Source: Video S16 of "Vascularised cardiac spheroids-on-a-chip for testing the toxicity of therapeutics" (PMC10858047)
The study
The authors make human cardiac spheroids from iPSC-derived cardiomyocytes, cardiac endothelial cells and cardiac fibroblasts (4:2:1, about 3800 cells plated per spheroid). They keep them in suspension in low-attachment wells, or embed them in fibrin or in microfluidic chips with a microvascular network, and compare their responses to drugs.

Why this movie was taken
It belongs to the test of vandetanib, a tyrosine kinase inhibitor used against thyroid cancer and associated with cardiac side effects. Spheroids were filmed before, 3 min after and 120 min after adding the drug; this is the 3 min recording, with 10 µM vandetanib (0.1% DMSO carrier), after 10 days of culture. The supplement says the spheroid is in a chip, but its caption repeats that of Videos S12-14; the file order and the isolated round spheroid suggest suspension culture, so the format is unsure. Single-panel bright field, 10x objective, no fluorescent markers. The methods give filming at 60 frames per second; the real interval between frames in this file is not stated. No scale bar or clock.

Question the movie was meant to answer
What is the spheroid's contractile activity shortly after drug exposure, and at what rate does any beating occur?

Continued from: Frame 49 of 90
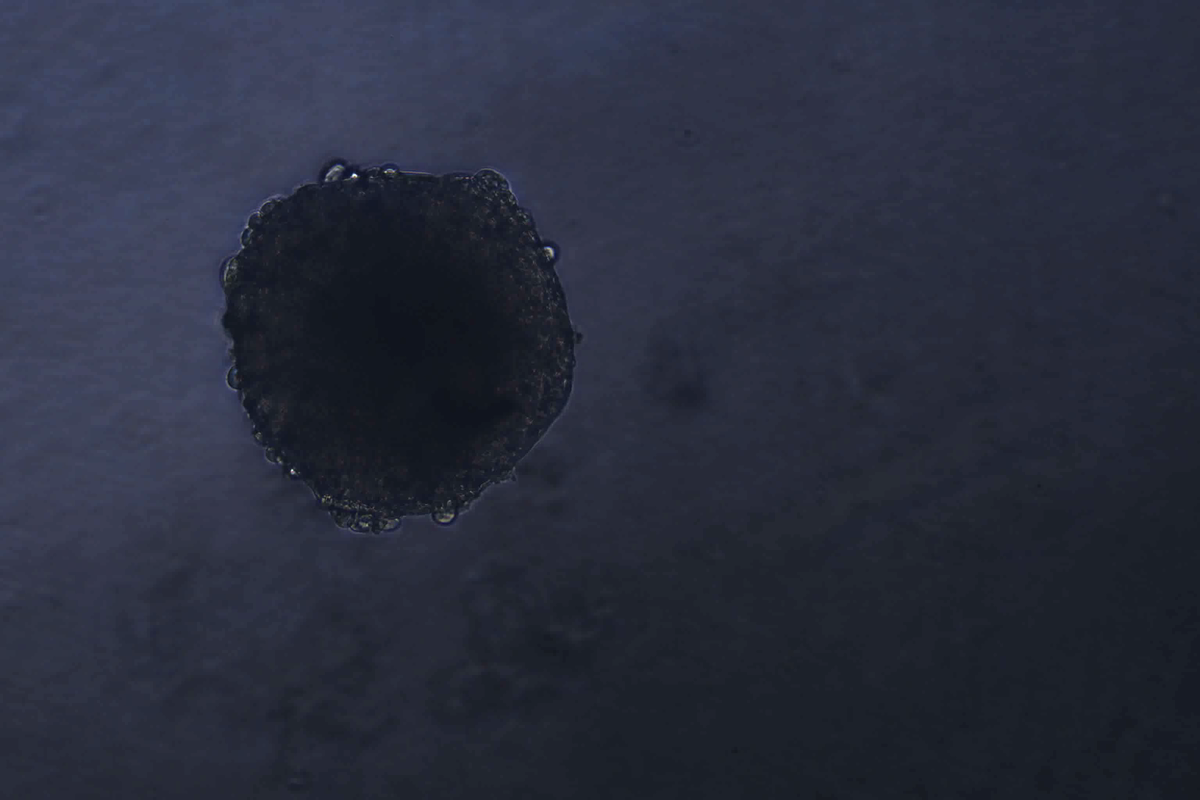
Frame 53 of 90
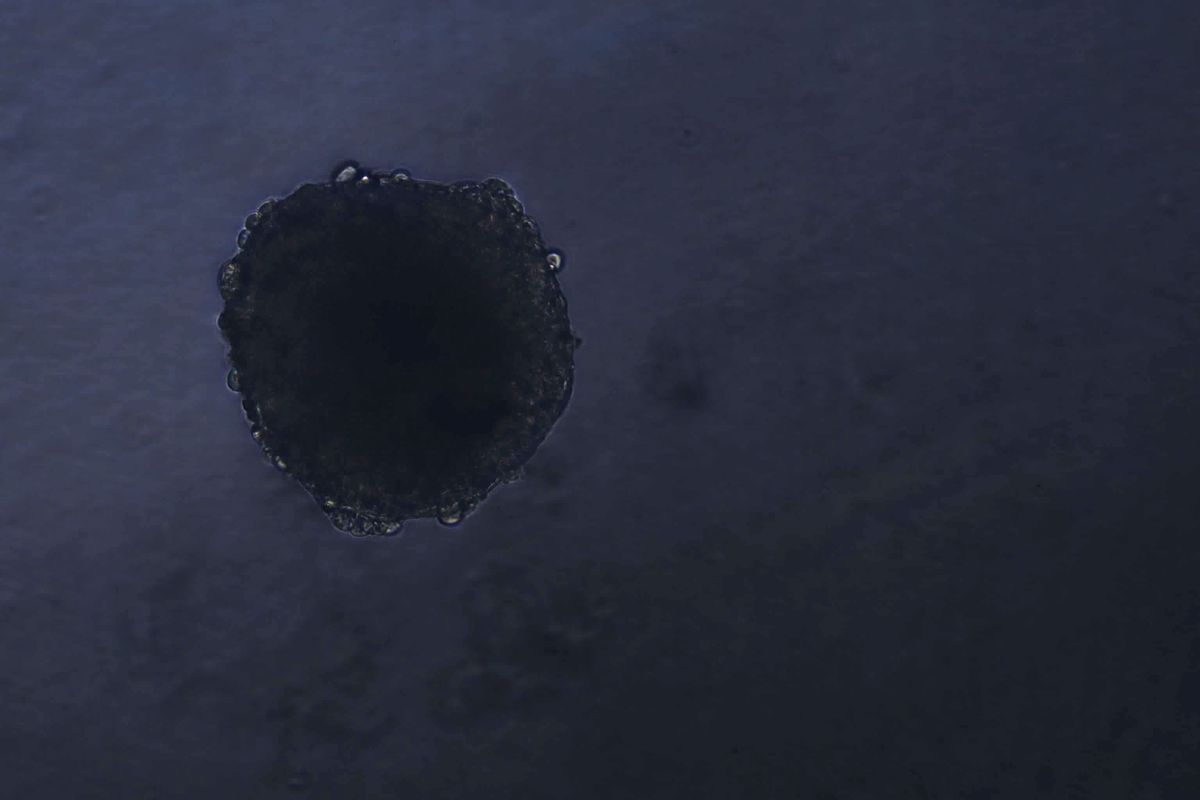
The spheroid fires its fifth contraction on schedule, so one dominant pacemaker probably still drives the coupled cardiomyocytes. The tissue stays at rest through frame 50. By frame 51 the lower-left surface cells have slid up toward the left flank, which bulges as the right margin draws in. By frame 53 the upper cells have shifted rightward, the upper margin has sunk and the upper-right cells are carried down, while the right margin has moved back out. The lower-left cells remain displaced, so the stroke is probably still in progress.

This early inward then outward motion of the right side favours uneven shortening with twist or tilt over uniform squeezing.

Onsets near frames 14, 26–27, 39 and 51 give a mean cycle of about 12.3 frames, with no missed beat. Because onsets are resolved only to about one frame, roughly 8% of a cycle, smaller beat-to-beat irregularity, including subtle effects of vandetanib on repolarisation, could go unnoticed.

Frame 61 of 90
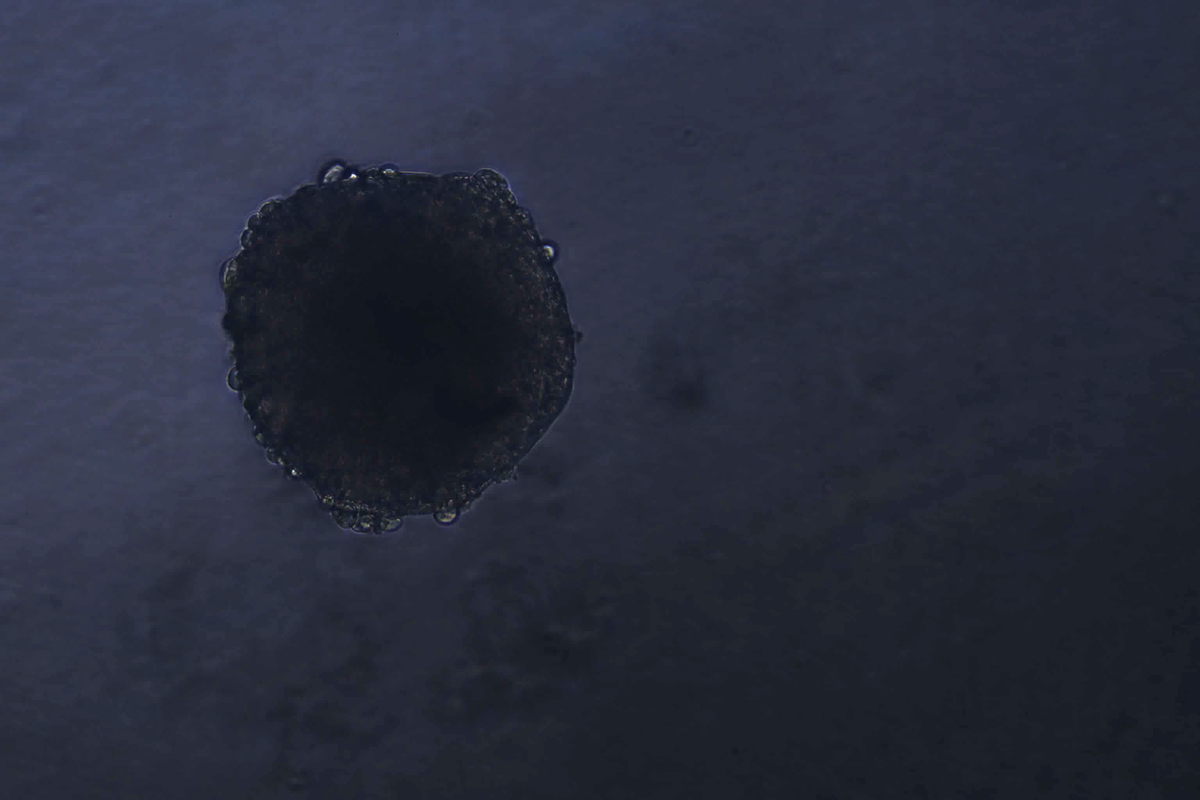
The spheroid reaches the peak of its fifth contraction and relaxes on schedule, so its cardiomyocytes still shed tension promptly. At frame 54 the upper margin and the upper-right cells sink a little further, even as the lower-left cells slide back down and the left flank pulls in. By frame 56 the upper cells have returned leftward and the upper-right cells have largely risen. A small remainder is gone by about frame 57, and the rim then rests through frame 61.

One side recoils while the other still moves inward, again favouring unequal regional mechanics, with twist or tilt, over uniform squeezing. Relaxing regions may be stretched by neighbours still shortening, but rim motion cannot show where calcium falls first.

Relaxations ending near frames 9, 21, 32, 45 and 57 average 12 frames apart. The rim does not creep inward during the pause, giving no sign of developing contracture. Prolonged repolarisation from vandetanib remains untested.

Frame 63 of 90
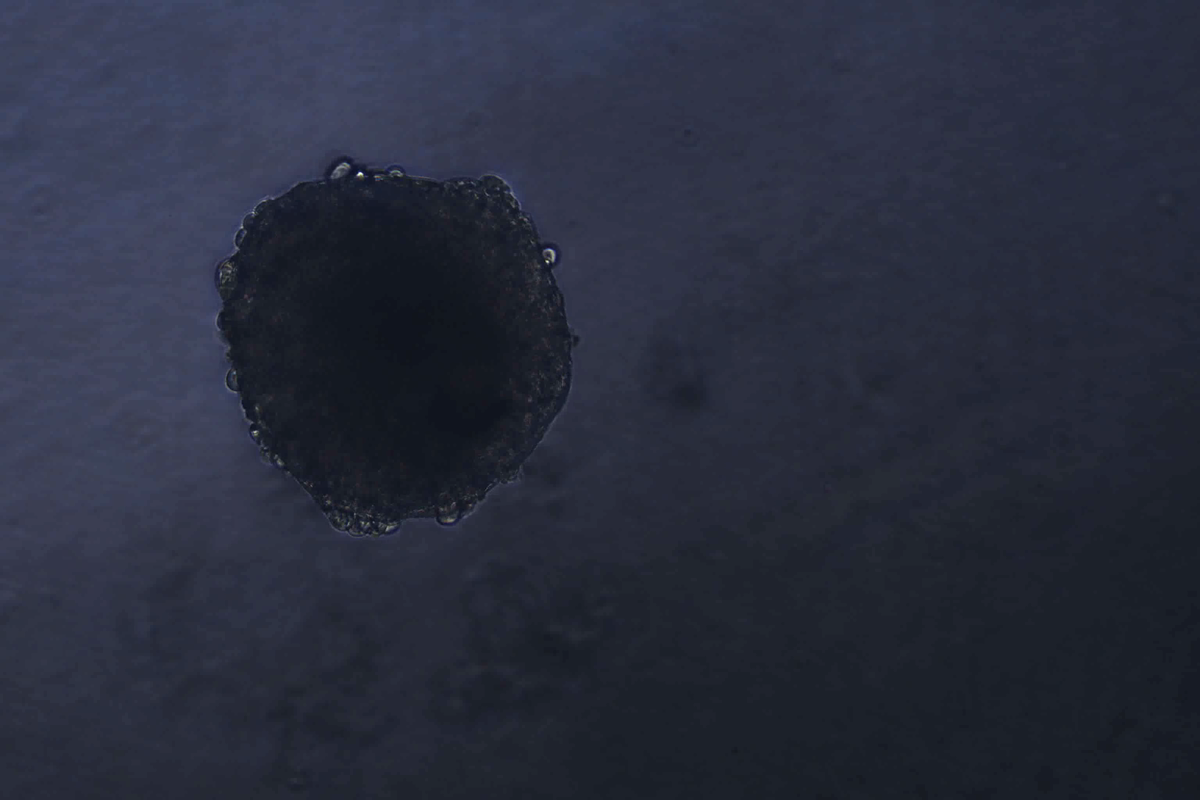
The spheroid fires its sixth contraction on schedule, so pacemaking and excitation–contraction coupling persist 3 min after vandetanib. The rim is still at rest at frame 62; by frame 63 the lower-left surface cells have slid up toward the left flank, which bulges as the right margin draws in. The upper cells have already begun to shift rightward and the upper-right cells to sink, so the stroke is still developing.

The surface cells on the left, top and upper right thus move in the same rotational sense around the tissue, while the bottom clump hardly moves. This suggests a twist or rocking about a more constrained base, probably driven by obliquely aligned cardiomyocytes, although a projected outline cannot separate the two.

Onsets near frames 14, 26–27, 39, 51 and 63 keep the mean cycle at about 12 frames. The pacemaker shows no progressive slowing within this recording, but the drug's effect on baseline rate remains unknown.

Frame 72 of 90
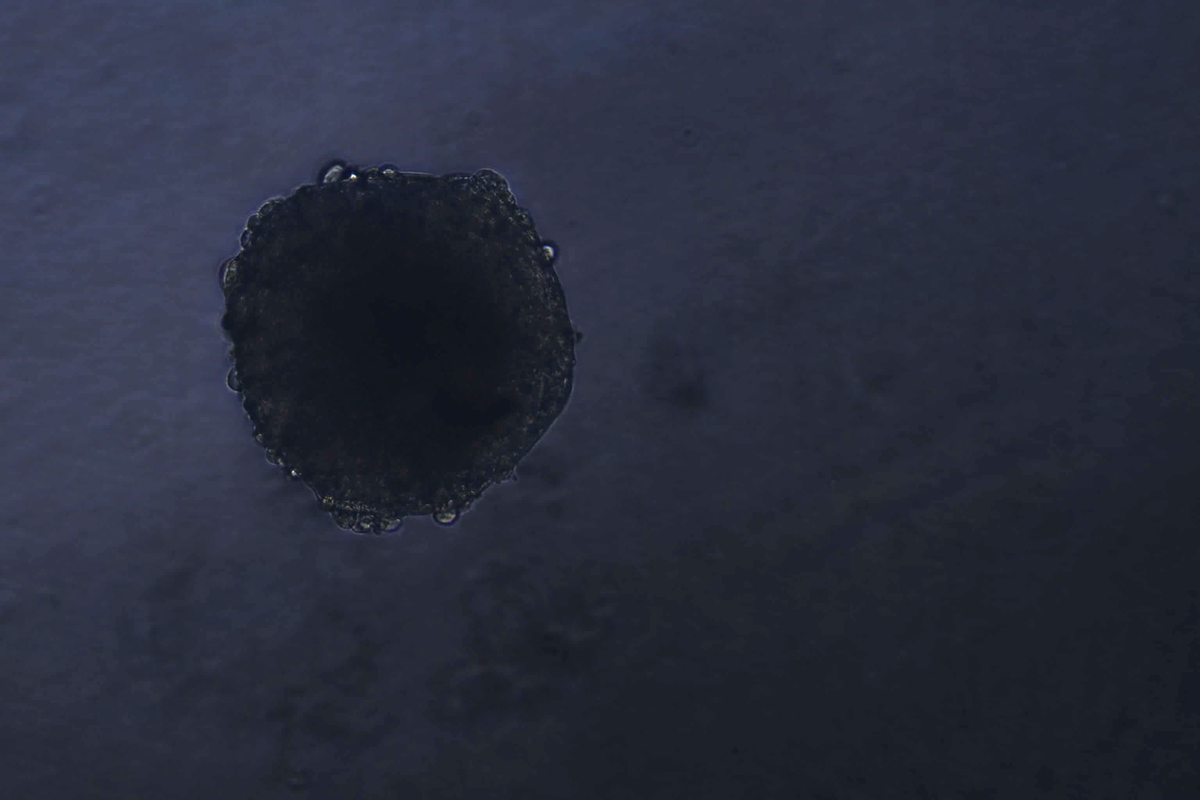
The spheroid reaches the peak of its sixth contraction, relaxes and returns to rest, so its cardiomyocytes are still generating and releasing force on each cycle. At frame 65 the upper cells lie further right and the upper-right cells lower, while the lower-left cells remain displaced. By frame 66 the lower-left cells have slid back and the upper cells have started leftward, yet the upper margin and upper-right cells are still low. Recoil is essentially complete by frame 69, and the rim holds still through frame 72.

The lower left again recoils before the upper right, so this order is a stable property of the tissue. It probably reflects how the cells and matrix are arranged rather than variable activation.

This relaxation ends about 12 frames after the last, matching the established cycle. Stroke size may alternate slightly: the upper-right rim cell moves 3.4–4.0% of the diameter in beats one, three and five, but 3.0–3.3% in beats two, four and six. Such mechanical alternans could suggest unstable calcium cycling or repolarisation. However, each peak is caught by only one or two frames, so uneven sampling could produce part or all of this pattern.

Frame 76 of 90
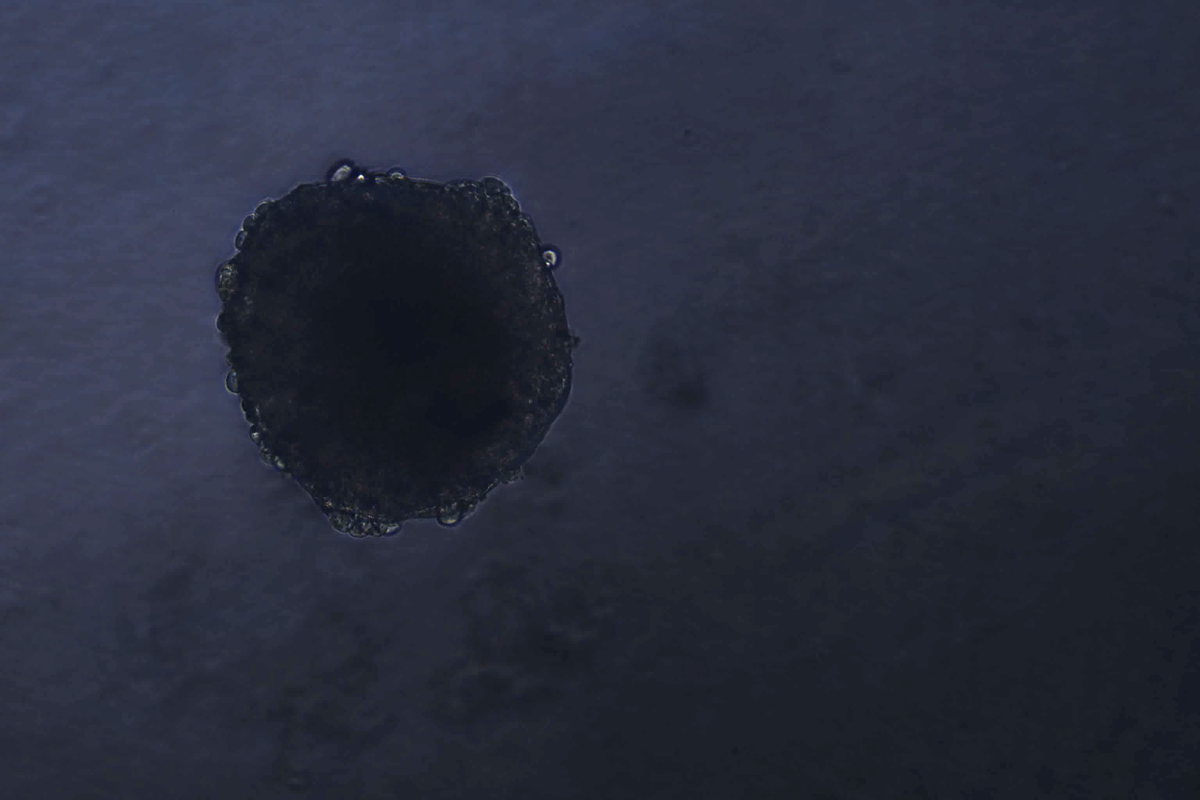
The spheroid fires its seventh contraction on schedule, so its pacemaker still drives coupled cardiomyocytes 3 min after vandetanib. The tissue rests through frame 73. At frame 74 the lower-left surface cells slide up, the left flank bulges and the lower-right margin draws in, while the upper cells have scarcely moved. By frame 76 the upper cells have shifted rightward, the upper margin has begun to sink and the upper-right cells are carried down, so the stroke is still developing.

Seeing the lower-left movement before the upper shift again supports a repeatable mechanical sequence, probably set by cardiomyocyte alignment and matrix stiffness, with twist or tilt still possible.

Onsets from about frame 14 to frame 74 span five cycles, or roughly 12 frames each. The latest interval is about 11 frames, but that difference lies within the sampling error, so it is not evidence of acceleration or irregularity. A rate per minute still needs the frame interval.

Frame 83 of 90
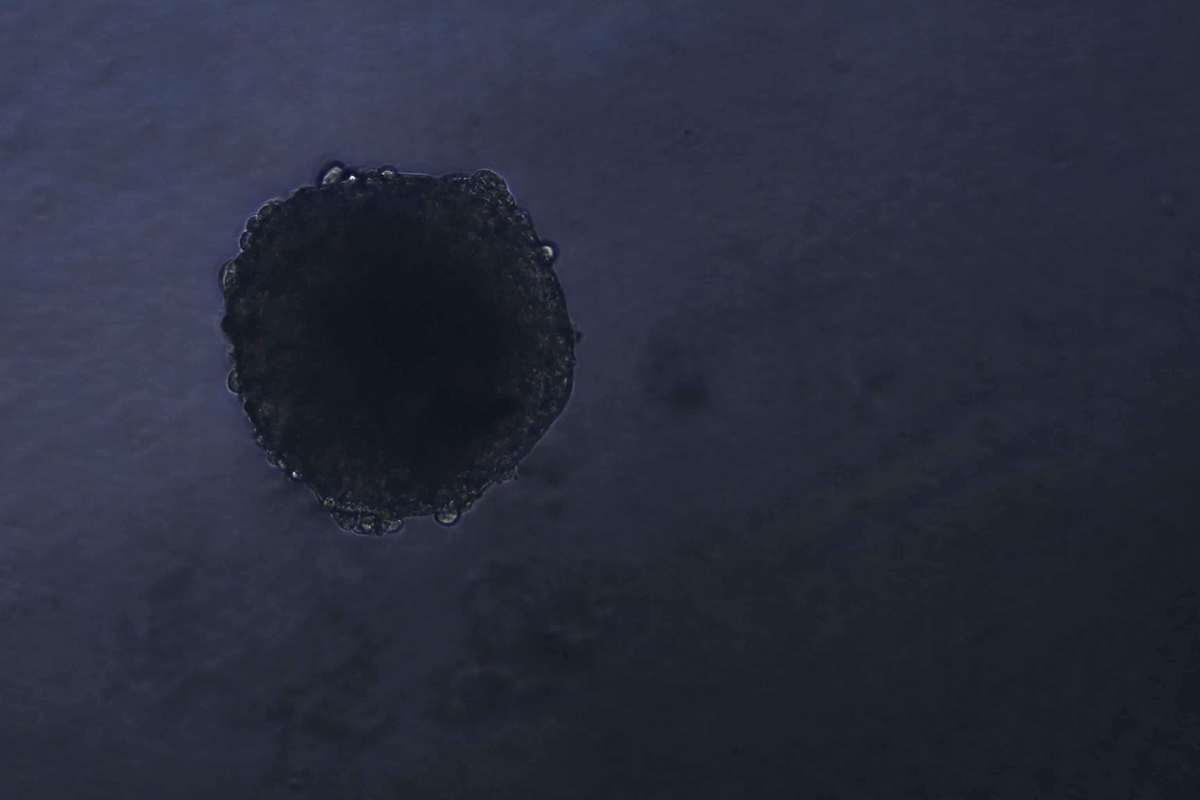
The spheroid peaks, relaxes from its seventh contraction and returns to diastole, so force generation and release remain coupled to a regular pacemaker. At frame 77 the upper cells lie further right and the upper-right cells slightly lower. By frame 78 the lower-left cells have slid back down and the upper cells have started leftward, although the upper margin and upper-right cells are still low. By frame 81 these have recoiled too, and the rim holds still through frame 83.

The lower left therefore again lets go first, supporting a fixed regional difference in shortening, stiffness or constraint, with twist or tilt still possible. Recoil ends between frames 78 and 81, consistent with the 12-frame cycle, and no aftercontraction is evident in the sampled rest.

Seven strokes with full recoil argue against acute contractile failure at 3 min. They do not rule out a drug-induced change in rate, force or repolarisation relative to baseline. If the rhythm holds, the next onset should fall near frame 86.

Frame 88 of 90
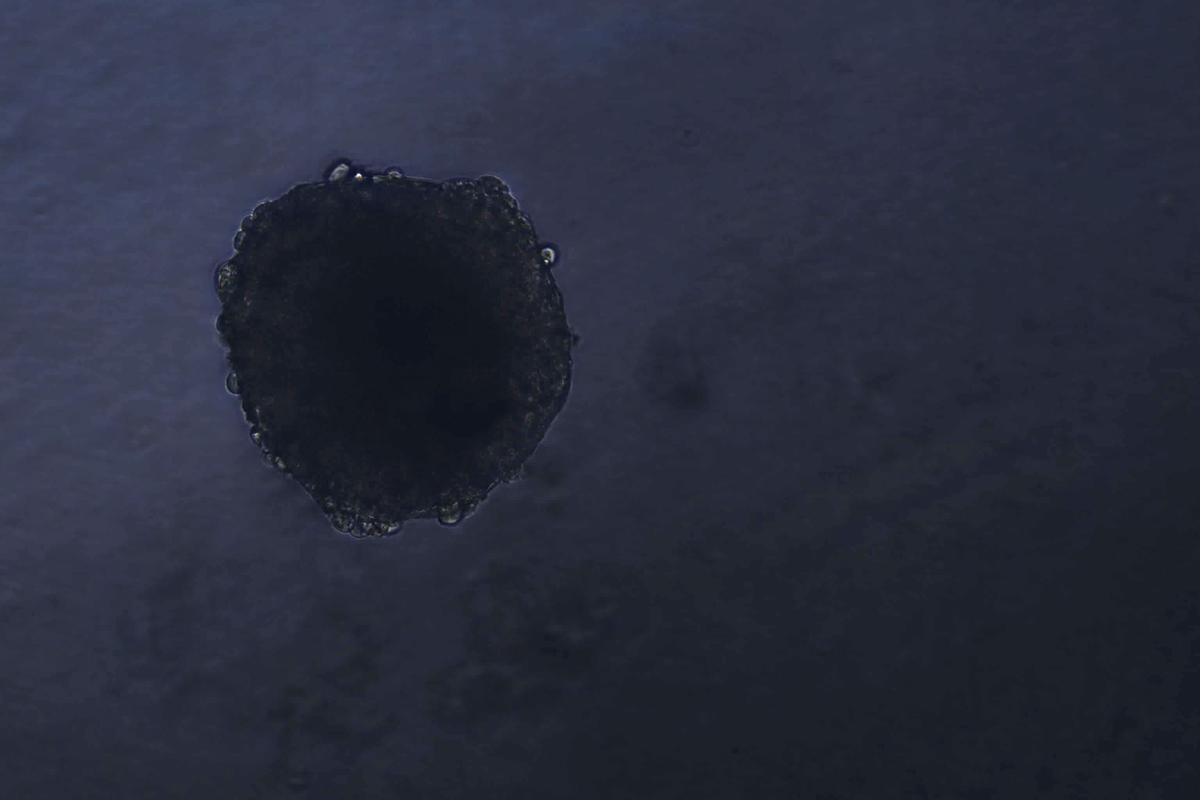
The spheroid fires its eighth contraction, so the pacemaker still captures the tissue. The rim rests through frame 87. By frame 88 the lower-left surface cells have slid up, the left flank bulges and the right margin draws in. The upper cells have also shifted rightward and the upper-right cells have sunk, so the stroke is already under way with the familiar sequence.

My prediction of frame 86 was slightly early: the first displaced frames are 74 and 88, 14 apart, against 11 for the interval before. Much of this contrast comes from sampling. Frame 74 caught its stroke just as it began, with the upper cells hardly moved, whereas frames 63 and 88 caught theirs later, and about one frame in four repeats the previous image. Allowing for the phase of the stroke, the last interval is about 13 frames against 12 before, within the timing uncertainty.

Ordinary pacemaker variability could account for so small a difference, and it gives no evidence that vandetanib's hERG block is delaying the next beat. The mean from frame 14 remains about 12.3 frames.

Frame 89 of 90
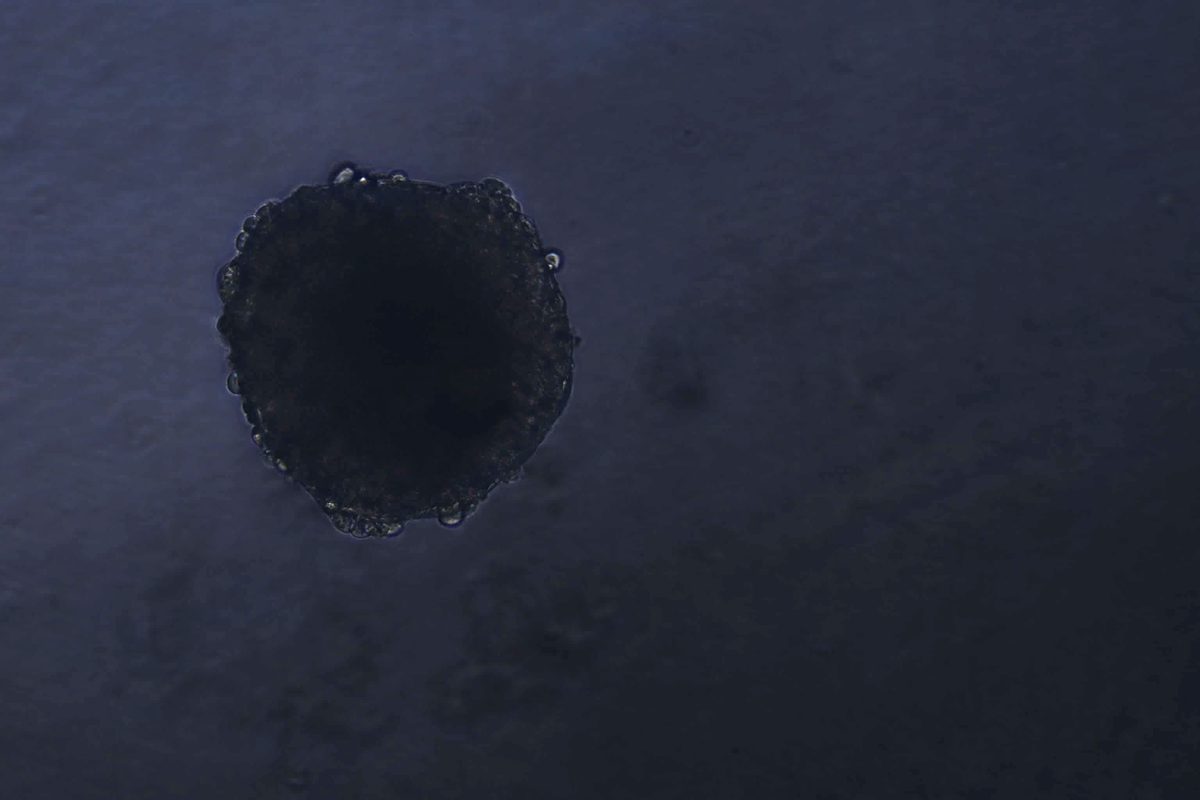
The spheroid is still shortening in its eighth contraction, which is developing into the familiar stroke. The upper surface cells shift further right and down as the upper margin sinks, and the upper-right cells are carried down and slightly outward. The right margin, drawn in at onset, moves back out a little, while the lower-left cells stay displaced and the bottom clump moves little. The fifth contraction showed the same combination at frame 53.

Fixed cardiomyocyte alignment and matrix constraints probably set this order, with twist or tilt still possible. A longer pause often lets the sarcoplasmic reticulum reload and sodium and calcium channels recover more fully, which can alter the next beat's strength. Here the preceding pause was at most slightly long, and no clear change in the stroke is visible, although its peak has not been identified.

The eighth beat therefore matches the earlier ones in mechanical pattern and, within the sampling, in timing. With one frame left, its full recoil probably will not be recorded.

